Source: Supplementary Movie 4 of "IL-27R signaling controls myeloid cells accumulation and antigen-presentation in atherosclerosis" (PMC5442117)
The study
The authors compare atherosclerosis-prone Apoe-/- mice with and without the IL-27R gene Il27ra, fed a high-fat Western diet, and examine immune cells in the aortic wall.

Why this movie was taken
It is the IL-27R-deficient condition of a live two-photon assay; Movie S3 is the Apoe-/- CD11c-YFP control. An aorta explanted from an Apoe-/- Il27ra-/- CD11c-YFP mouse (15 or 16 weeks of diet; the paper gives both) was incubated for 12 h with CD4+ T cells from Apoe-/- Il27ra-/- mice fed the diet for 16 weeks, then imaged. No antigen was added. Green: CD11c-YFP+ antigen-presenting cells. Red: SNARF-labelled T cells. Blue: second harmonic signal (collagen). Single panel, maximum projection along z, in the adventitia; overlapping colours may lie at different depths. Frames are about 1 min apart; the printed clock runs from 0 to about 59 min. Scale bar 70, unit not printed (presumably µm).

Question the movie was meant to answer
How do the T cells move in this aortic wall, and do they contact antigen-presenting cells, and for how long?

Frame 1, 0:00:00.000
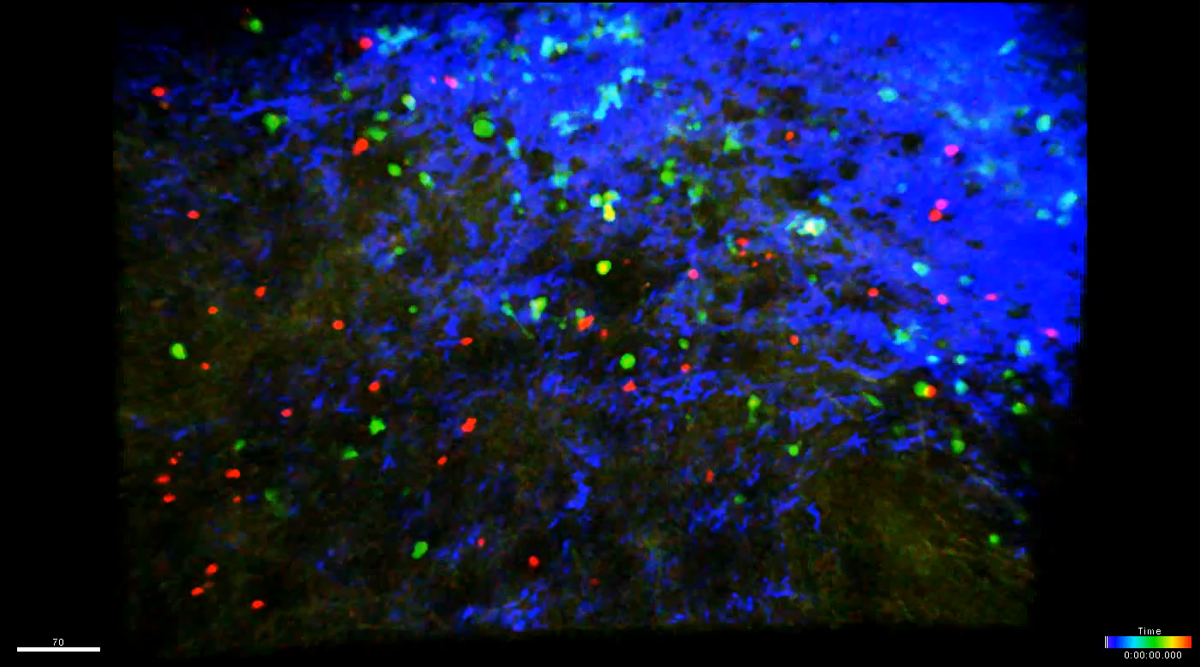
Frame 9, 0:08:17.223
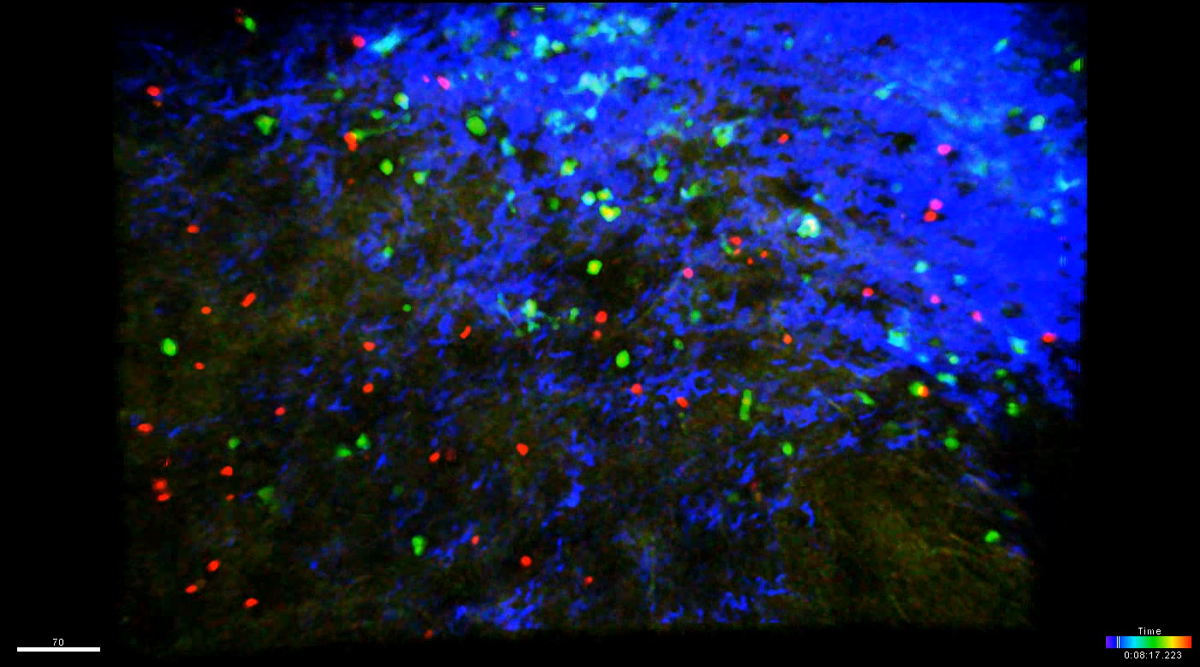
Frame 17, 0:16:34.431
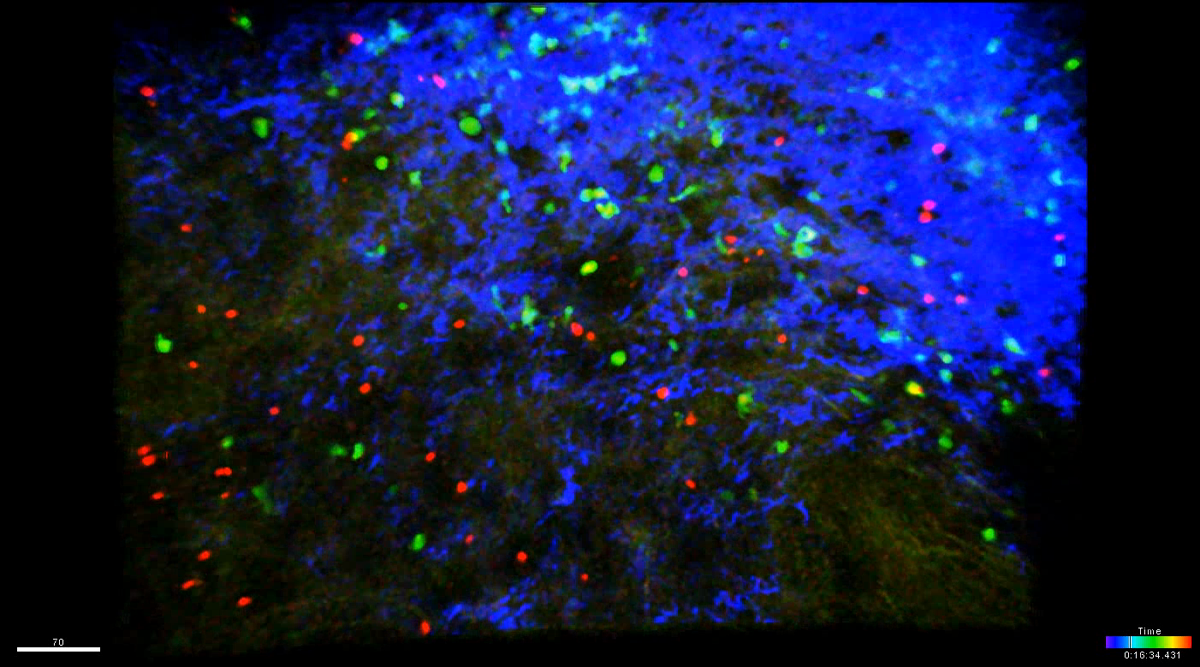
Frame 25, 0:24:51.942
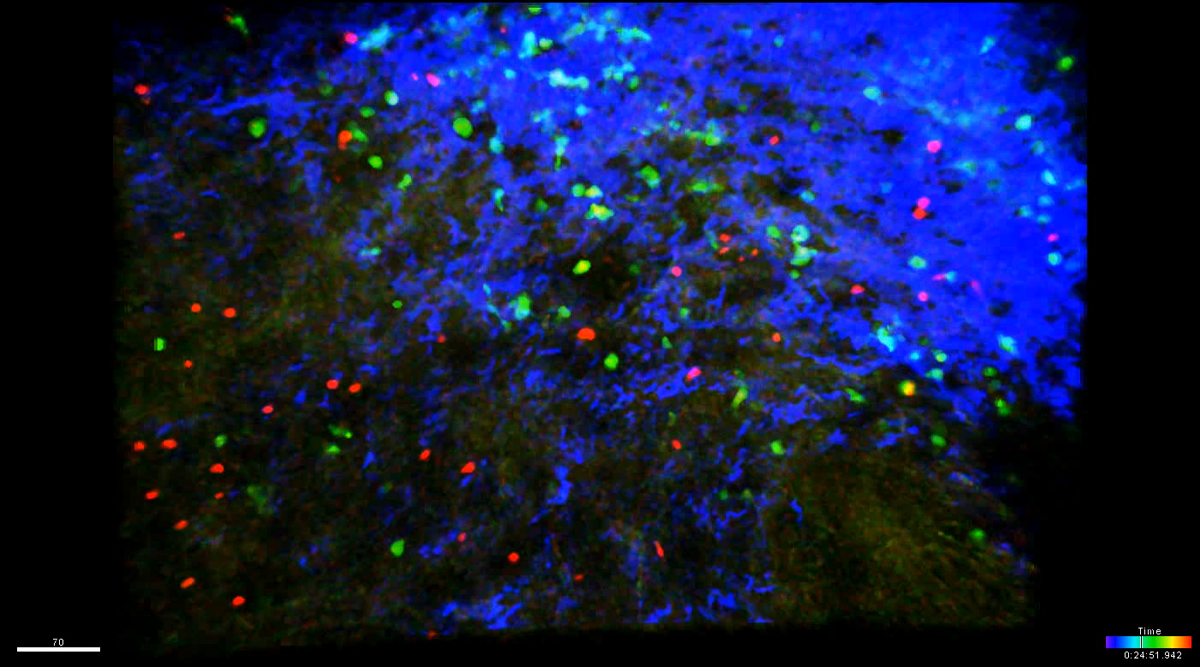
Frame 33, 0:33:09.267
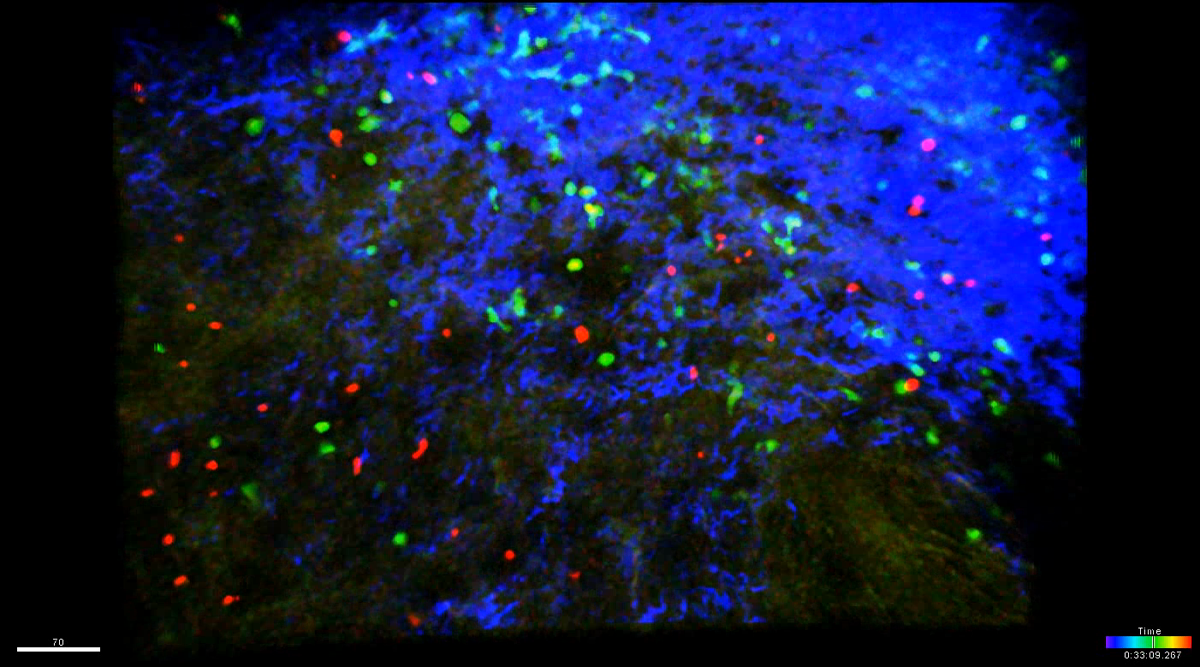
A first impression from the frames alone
The longest 'contact' may be clearance of a dying T cell rather than an antigen-recognition synapse. The frames show a thin CD11c+ crescent curved around a SNARF+ body. That body looks irregular or split in two in many frames. Two SNARF+ spots, visibly smaller than most T cells, lie beside it and keep nearly the same arrangement for the hour while other T cells crawl past elsewhere. It is known that dying T cells fragment and that CD11c+ phagocytes form cups around them. By inference, this group may be an efferocytic or stalled phagocytic site. If so, counting it as a ≥59 min T cell-APC interaction would inflate dwell time. The notes record the crescent contact but not the small satellites.

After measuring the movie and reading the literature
Small stationary specks beside one arrowed immune-cell contact
At one of seven T cell contacts arrowed in the paper, three unusually small and motionless dye-labelled specks lie nearby and could be pieces of a T cell, but no engulfment is seen and the film has no marker that could show whether any cell is dying.

Whether any cell here is dying or being cleared cannot be tested: the film is a projection, with no death marker and no z-stack. What follows concerns one site in one movie.

The group is real. A thin, curved CD11c-YFP+ cell lies beside a SNARF+ T cell from frame 1 to 58, riding the tissue drift. There are three small SNARF+ bodies, not two: two satellites and one at the crescent's tip, which makes the main body look split. At about 5-6 µm they are three of the five smallest of 41 long-tracked red objects; their clustering is unlikely by chance (p = 0.003, post hoc), and none of 18 moving tracks is as small. Debris from a T cell that died during co-culture is plausible. But planes 10-15 µm apart can make intact cells look small, and small bodies are not significantly stiller than the rest (5 of 5 versus 24 of 36, p = 0.30).

Engulfment is not seen. In 58 frames the crescent never closes or turns red, the satellites do not approach, and the main body keeps its size and 91-92% of its dye. The tip body is the one candidate for clearance: it overlaps green, changes shape and loses 30% of its red signal, the largest loss among 25 bodies measured. Yet a normal-sized body lost nearly as much.

A recognition synapse is not shown either. By a strict cutoff the main body touches green in only 2% of frames, against 31-69% for the five other long-tracked arrowed cells. Stillness is common away from APCs: 21 of 30 tracks more than 15 µm from green, and 4 of 6 within 3 µm. Nor is it uniquely long: 5 of 7 arrowed cells stay put for 58 frames.

Movie S3 has no such cluster (0 of 1 movie), but few cells.

Figure 5E arrows this cell as one of seven interactions. The text I read does not discuss the specks or exclusion of dead cells in imaging, and Figure 5 does not plot duration. The effect of one event on the averages was not computed.

Nearest opened work, on SNARF-labelled thymocytes, found deaths at phagocytes but also many viable cells attached over 30 minutes. Contact alone therefore cannot decide.

Verdict: observation confirmed with corrections; interpretation undecided. Most likely (45%) a stationary normal-sized T cell near an APC with small debris; clearance about 20%.

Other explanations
1. Efferocytic or stalled phagocytic site (about 20%, mainly for the tip body). For: tip body overlaps green, changes shape and loses 30% of red signal, the largest loss among the 25 bodies compared. Against: no closure in 58 frames, no red gained by the crescent, satellites do not approach; one normal-sized body elsewhere lost nearly as much (0.73), so fading or focus change could explain it.
2. Small or out-of-plane intact T cells (about 25%). For: 10-15 µm z step, diameters only 5-6 µm, stable satellite shapes; immobility is common. Against: 0 of 18 movers is as small.
3. Antigen-recognition contact of the main body, as the arrow implies (about 20%; compatible with the best reading). For: neighbours for 58 frames. Against: touches green by strict cutoff in only 2% of frames; stillness does not track APC distance: 4 of 6 long tracks at median <3 µm are still, and 21 of 30 at >15 µm.
4. Projection overlap at different depths (about 25%, compatible with the others): untestable.
5. One T cell with a process (tip body) or autofluorescent particles (about 10%). For: brief bridge near frames 42-43. Rivals overlap, so figures do not sum to one.

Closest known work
Nearest opened: PMC3660248 (passages). Same: SNARF-labelled T-lineage cells and fluorescent phagocytes under two-photon; 31 of 31 deaths occurred in intimate contact with or inside a phagocyte, yet many viable cells also stayed attached >30 min. Differs: thymus, induced death, a death readout. Left as new here: only that one arrowed aortic contact has small SNARF+ bodies beside it.
PMC5442117 (source; passages, Figs 4-5, supplement opened): arrows the site as interaction.
PMC11169609 (passages opened): review of efferocyte-T cell crosstalk in atherosclerosis; no such imaging in what I read.
PMC3499560 and PMC6957271 (search abstracts only): DCs engulfing apoptotic T cells; phagocytosis in thymocyte selection.
The authors' earlier explant paper (their reference 9) was not found by search and was not read.

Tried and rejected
First tip-body fading (0.52) rejected: extrapolated path and green subtracted; redone per frame, red only, 0.70. Small bodies as specially immobile: rejected, 5 of 5 versus 24 of 36, p = 0.30. Size versus excursion: rho 0.31, p = 0.09, not significant. Uniquely long contact: rejected; 5 of 7 arrowed cells, this one included, stay within 3 µm for 58 frames, the other two move 7 and 12 µm (17-frame track). My earlier wording that all other arrowed pairs are as still was too broad. Stillness as a sign of APC contact: no association seen, few near cells. First arrow mapping failed because the figure is stretched vertically; corrected in a check. Small bodies near arrowed contacts in general: another small body lies 14.5 µm from a second arrowed cell, but that is one case. First phase-correlation script failed and was replaced. A stem-word text search returned nothing and is uninformative.

